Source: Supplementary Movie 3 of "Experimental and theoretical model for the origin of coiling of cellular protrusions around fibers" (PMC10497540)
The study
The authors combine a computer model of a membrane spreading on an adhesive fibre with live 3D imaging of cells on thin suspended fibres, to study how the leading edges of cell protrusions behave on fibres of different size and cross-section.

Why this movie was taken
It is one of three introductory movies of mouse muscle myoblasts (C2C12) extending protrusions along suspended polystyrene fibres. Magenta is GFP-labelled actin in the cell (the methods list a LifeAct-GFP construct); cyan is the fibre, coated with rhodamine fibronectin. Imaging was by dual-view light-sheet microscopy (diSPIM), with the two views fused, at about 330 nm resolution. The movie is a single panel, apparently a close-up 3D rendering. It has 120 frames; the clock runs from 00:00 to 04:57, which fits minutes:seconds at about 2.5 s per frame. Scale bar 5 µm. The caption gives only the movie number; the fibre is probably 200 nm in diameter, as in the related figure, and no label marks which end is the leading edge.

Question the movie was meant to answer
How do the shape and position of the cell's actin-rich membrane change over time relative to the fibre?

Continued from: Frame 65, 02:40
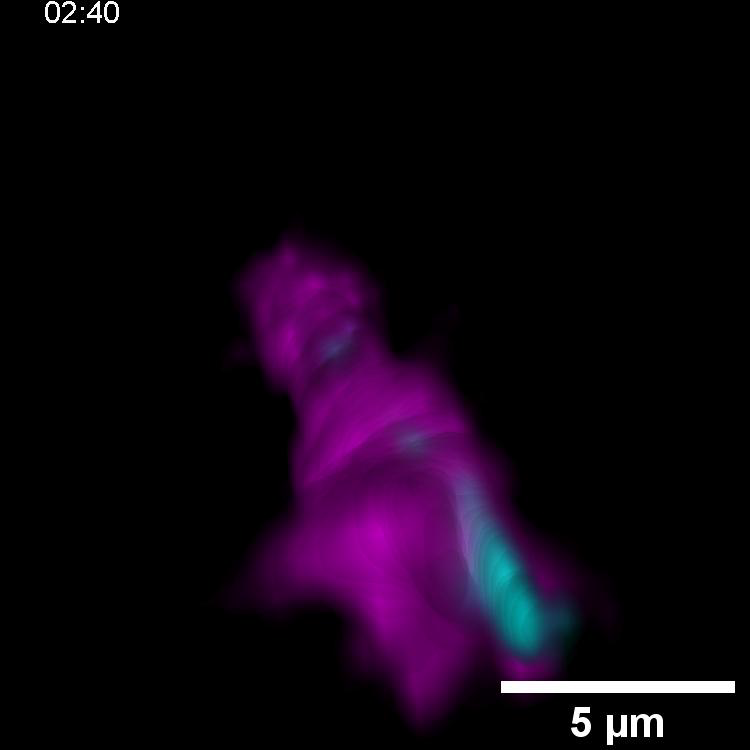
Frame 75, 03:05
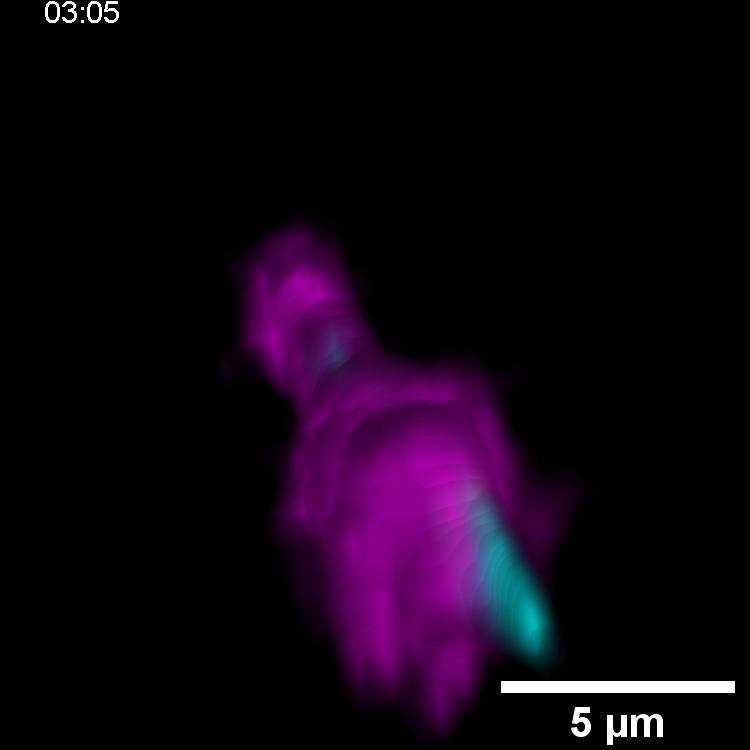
The myoblast gathers its fan into a compact, rounded sheet beside the fibre and then sends out new forward fingers. The outer corner withdraws by over 1 µm, mostly by 02:47, while the fibre-side finger briefly lengthens and then shortens by more than 1 µm by 02:57. Two blunt fingers stand at the front by 03:05. The regained length, about 1 µm in 8 s, fits polymerization in bundled filaments.

The dim zone beside the fibre first sharpens into a rimmed pocket, then fills from 02:52, probably by membrane collapsing or new lamella spreading in. Actin spreads over the adjacent fibre edge through 03:05 and the near-face boundary creeps forward about 0.4 µm, leaving roughly 2.5 µm bare. The fibre signal at the crease also fades, consistent with thicker cover there.

Faint veils stand off both flanks around 02:55. The near one, seen from 02:50, fades, while the far one becomes a horn by 03:05, without a near-flank finger passing behind the fibre to supply it. Growth on both flanks therefore fits better here than one-way circulation.

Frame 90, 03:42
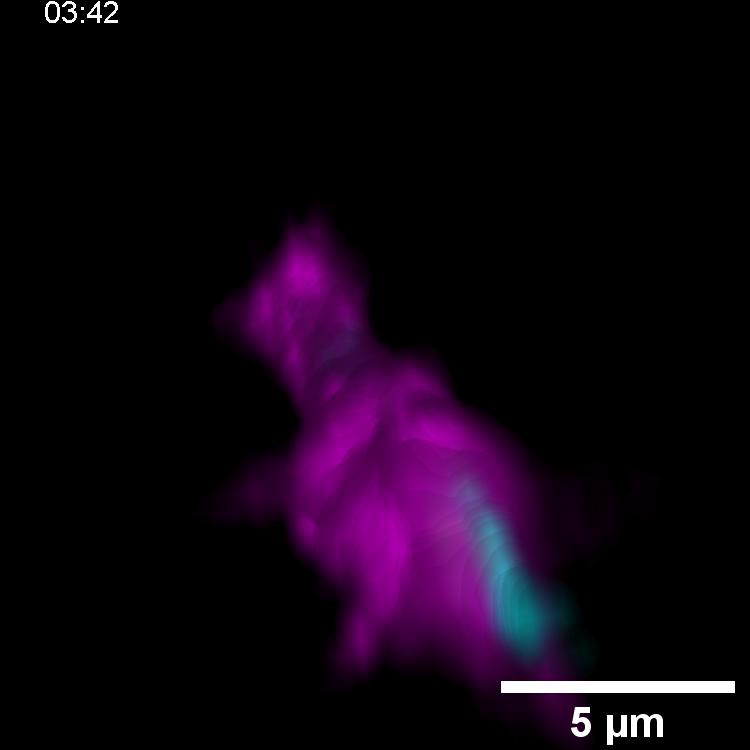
The myoblast keeps gaining ground over the fibre's near face while its free margin frays and regrows. The cover I noted at 03:05 persists and creeps forward by about 0.5 µm, leaving about 2 µm of fibre bare by 03:42. The simultaneous whole-cell view also shows the protrusion's tip continuing along the fibre, so this is net advance, though its adhesion is not shown.

The two front fingers first spread and blunt, and by 03:17 only a ragged edge remains, while the far-flank horn fades. A broad finger regrows by 03:30, and actin beside it reaches past the fibre's visible end. That end is presumably where imaging stops on a fibre that continues, so this actin stands below or beside the fibre rather than rounding a tip. A faint far-flank horn and veil reappear about 2 µm out at 03:40, so the margin may spread behind the fibre, but a separate far-side veil remains possible.

The sheet reopens a dim hollow from 03:25, largest and sharply rimmed at 03:35, then mostly filled by 03:42. Like the earlier pocket, it is probably a curved ruffle opening and collapsing; no uptake is shown. A thin outer-flank protrusion appears near 03:10, lengthens from about 03:25 and persists, suggesting the cell still protrudes on several sides at once.

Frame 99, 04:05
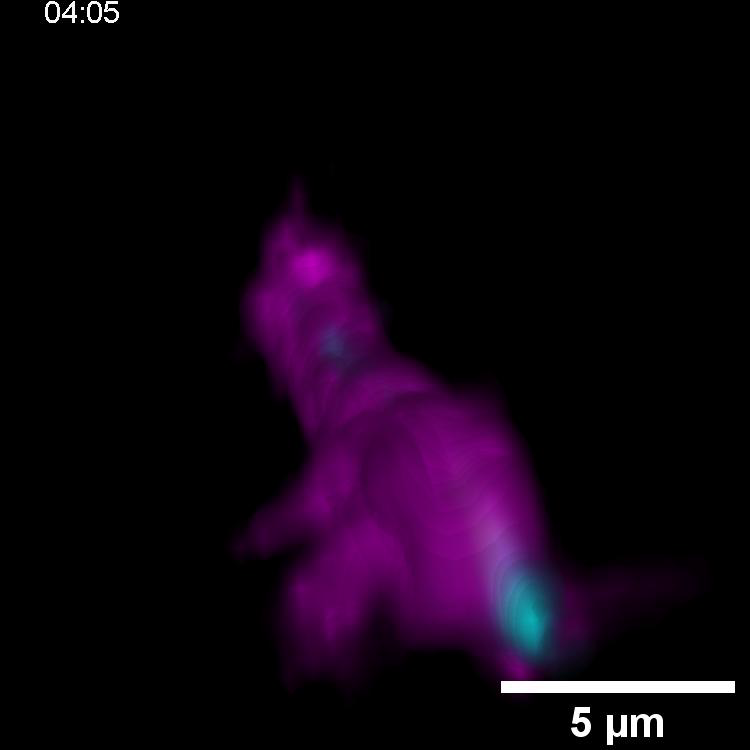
The myoblast broadens astride the fibre, carrying sheet on both flanks while its slow advance over the near face continues. The far-flank margin bulges by up to about 1 µm, weakening my view of persistent one-sidedness. Over the near face, actin gains only about 0.3 µm in these 22 s, leaving roughly 1.7 µm bare, so the rate is near 0.015 µm/s, far below that of the fingers. Net advance is probably limited by adhesion, or by retraction undoing growth, rather than by how fast actin can polymerize. The rendering cannot show whether this membrane adheres or arches over the fibre.

The front still reorganizes. Actin past the fibre's visible end withdraws by about 1 µm, and the old far-flank veil fades by 03:50. A thin far-flank spike nearly 3 µm long appears between 04:00 and 04:05, probably swinging into view. On the near flank, fingers separate by 03:55, then give way to a blunt lobe behind a deep notch. The outer protrusion shortens, regrows and tilts forward, outlasting most earlier ones.

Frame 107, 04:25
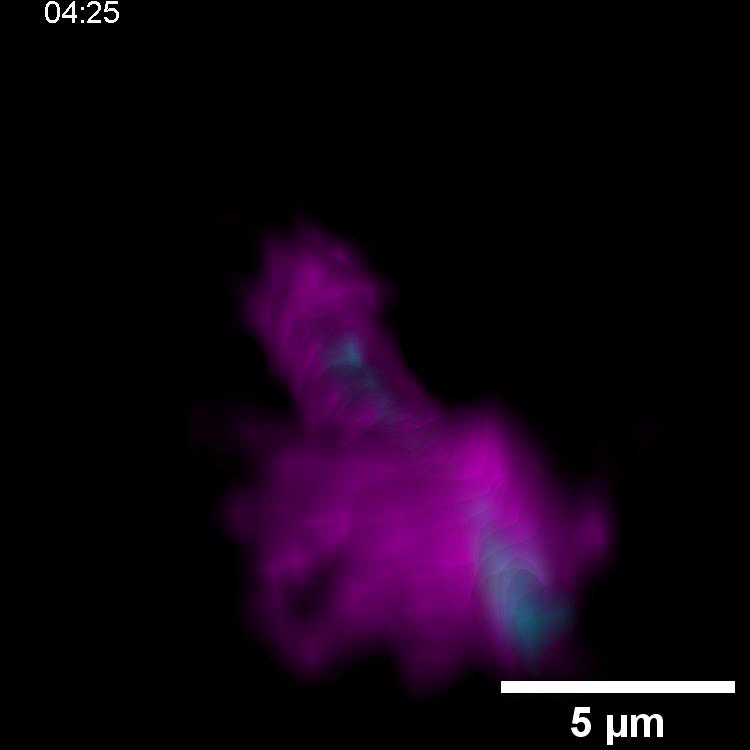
The myoblast folds part of its sheet into an actin-rich ridge and carries it rearward, while new lamella widens ahead of it on both flanks. The ridge stands among the near-flank fingers at 04:12, tilts across the sheet by 04:17, then flattens, leaving dense actin at the far shoulder by 04:22. A ruffle carried back by retrograde flow or contraction fits best.

The far-flank spike likewise sweeps back toward the cell, about 2.4 µm between 04:07 and 04:12, too fast for polymerization alone, then broadens and shrinks to a lobe. Because structures on both flanks move rearward, and the ridge appears to shift across the fibre's near face, a one-way circulation around the fibre does not explain this episode.

The long-lived outer protrusion merges into the widening fan. Actin cover near the fibre's visible end persists and the exposed tip dims. Fibre signal now runs about 2 µm along the neck behind, suggesting that cover thins there. In the simultaneous whole-cell view, the rear of the actin-dense head moves forward by 3 to 4 µm over about the same time, so the thinning is probably real, as the dense head advances and leaves a thinner neck.

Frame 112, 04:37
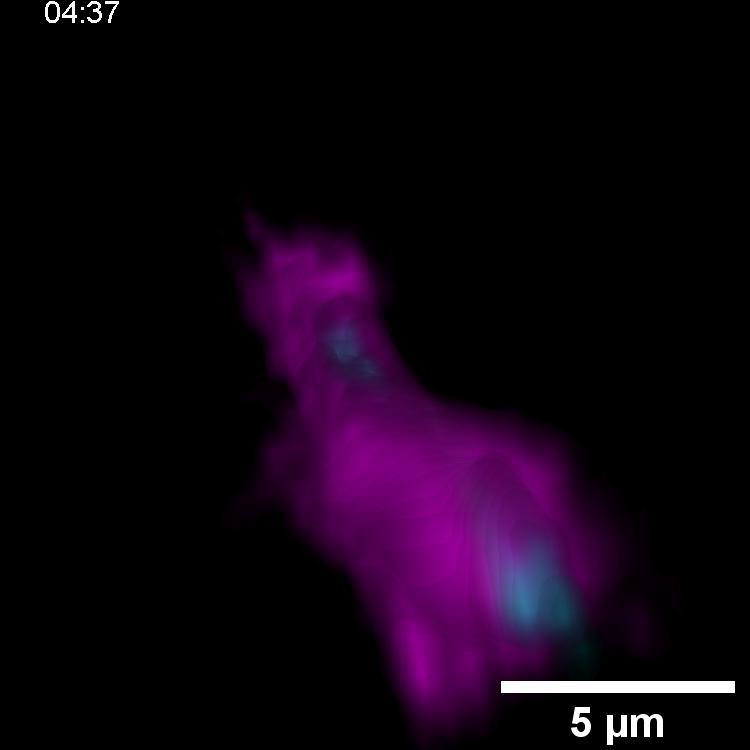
The myoblast narrows its fan into a fibre-aligned protrusion, pulling in the outer near flank while extending beside the fibre. The outer margin withdraws by about 1.5 µm, its end lobe is lost by 04:30, and an actin-rich ridge runs along the edge at 04:32 to 04:35 before fading. The sheet therefore probably folds and contracts inward, although rotation out of view could contribute. The widening I noted at 04:25 was brief on this side.

The fibre-side finger gains nearly 1 µm by 04:32 with a dense core, then broadens. This pace suits polymerization in bundled filaments.

The far-flank horn blends into a rounded margin, leaving actin on both sides of the fibre. By 04:37 an arched actin rim frames a dim trough behind the exposed fibre, suggesting that membrane surrounds it without closing over its front. The fibre signal also shortens along the neck, consistent with thicker cover there. One-way circulation gains no support.

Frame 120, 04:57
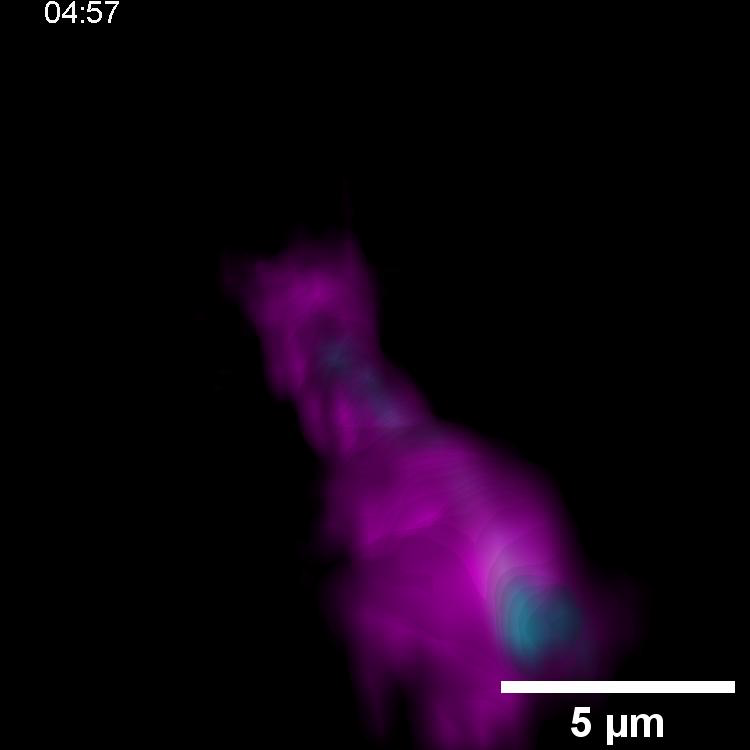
The myoblast ends the movie with denser actin around the covered fibre while its front keeps splitting into fingers. The dim trough behind the exposed fibre narrows at once, and by 04:55 dense actin fills it, which revises my 04:37 picture of membrane leaving the front open. The cover barely moves forward, however, and about 1.5 µm of blunt fibre stays exposed, so actin thickens or folds in place more than it advances over bare fibre. Fibre signal still blends through the actin, so the layer may be thin, and adhesion is not shown.

A curved ridge rises on the outer near flank at 04:45, weakens by 04:50, and a ridge then lies across the rear of the sheet. This could be one ruffle tilting rearward or two successive folds. The single front finger gives way to a thin outer finger and a broad fibre-side arm, whose tips reach the field's edge. Fibre signal lengthens along the neck, so cover there probably thins again.

Overall, the edge reshapes constantly, folding and protruding on both flanks, without clear one-way circulation.

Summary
The myoblast advances along a fibronectin-coated fibre behind an actin-rich fan that constantly folds, splits and withdraws. Actin polymerization probably drives its fingers, which often lengthen at about 0.1 µm/s, similar to actin ruffles spiralling on other suspended fibres, about 6.6 µm/min [PMC7374753]. Contraction, folding and membrane tension probably pull parts back, although none of these forces was measured.

At 00:00 the fan stands mainly to one side of a bare near face. Until about 01:50 fingers and ruffles come and go, mostly on that flank, with brief far-flank lobes and little change in cover. Between 01:52 and 02:37 actin disappears beside the fibre and appears opposite it up to three times, suggesting passage behind the fibre. After 02:57 growth on both flanks and rearward sweeps make regular one-way circulation less likely.

Cover of the near face grows steadily from about 01:50. The bare stretch falls from about 4.3 µm then to 2 µm at 03:42, and more slowly to about 1.5 µm at 04:57, with the fan astride the fibre. A whole-cell view with the same clock and matching shapes (Supplementary Movie 1) shows this protrusion's tip advancing about 5 µm, near 0.02 µm/s, mostly after 01:15. Net progress is therefore steady but several times slower than finger growth, much of which is undone by retraction.

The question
The movie answers partly. The actin-rich edge changes shape within seconds, alternating between broad fans (01:05), compact arms (01:50) and split fingers (04:57). Its position shifts from mainly one flank (00:00, 01:05) to both flanks and more of the near face (02:25 to 04:57). Individual fingers and veils are short-lived, but the cover over the fibre is mostly kept and extended.

Swinging around the fibre is most plausible at 01:52 to 02:07, when the whole-cell view also shows a flap swinging outward and rearward. Later passages are hidden, and retraction plus new growth could look similar. Close wrapping is unproven, because blended, blurred signals cannot separate adhesion from membrane arching over the fibre. With one cell and one fibre, size and cross-section effects remain untested.

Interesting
First, flaps and spikes sweep at about 0.5 µm/s (01:32 to 01:37, 04:07 to 04:12), faster than the fingers usually grow. They may pivot or fold under contraction or retrograde flow; free-swinging actin-rich extensions are known from cells on suspended fibres [PMC7374753], and filopodia can rotate by twisting their actin core [PMC8960877]. I am fairly confident of the motion, but not its cause. Actin speckle tracking with acute myosin II inhibition could separate these.

Second, rimmed hollows open and collapse beside the fibre (01:40, 02:47, 03:35). They may be curled ruffles, or cups related to macropinocytosis; confidence in uptake is low. A membrane marker, fluid-phase dextran and a PI3K inhibitor would test this.

Third, the fibre shows through the neck while actin is dense over the fan ahead (04:25, 04:57). The whole-cell view shows the rear of the dense actin moving forward too, so the cell probably carries a compact actin-rich head along the fibre and leaves a thinner neck. I am fairly confident of the pattern, but not whether membrane there peels away or only loses actin. Cross-sections with membrane and paxillin markers would show whether membrane remains there and where it adheres.

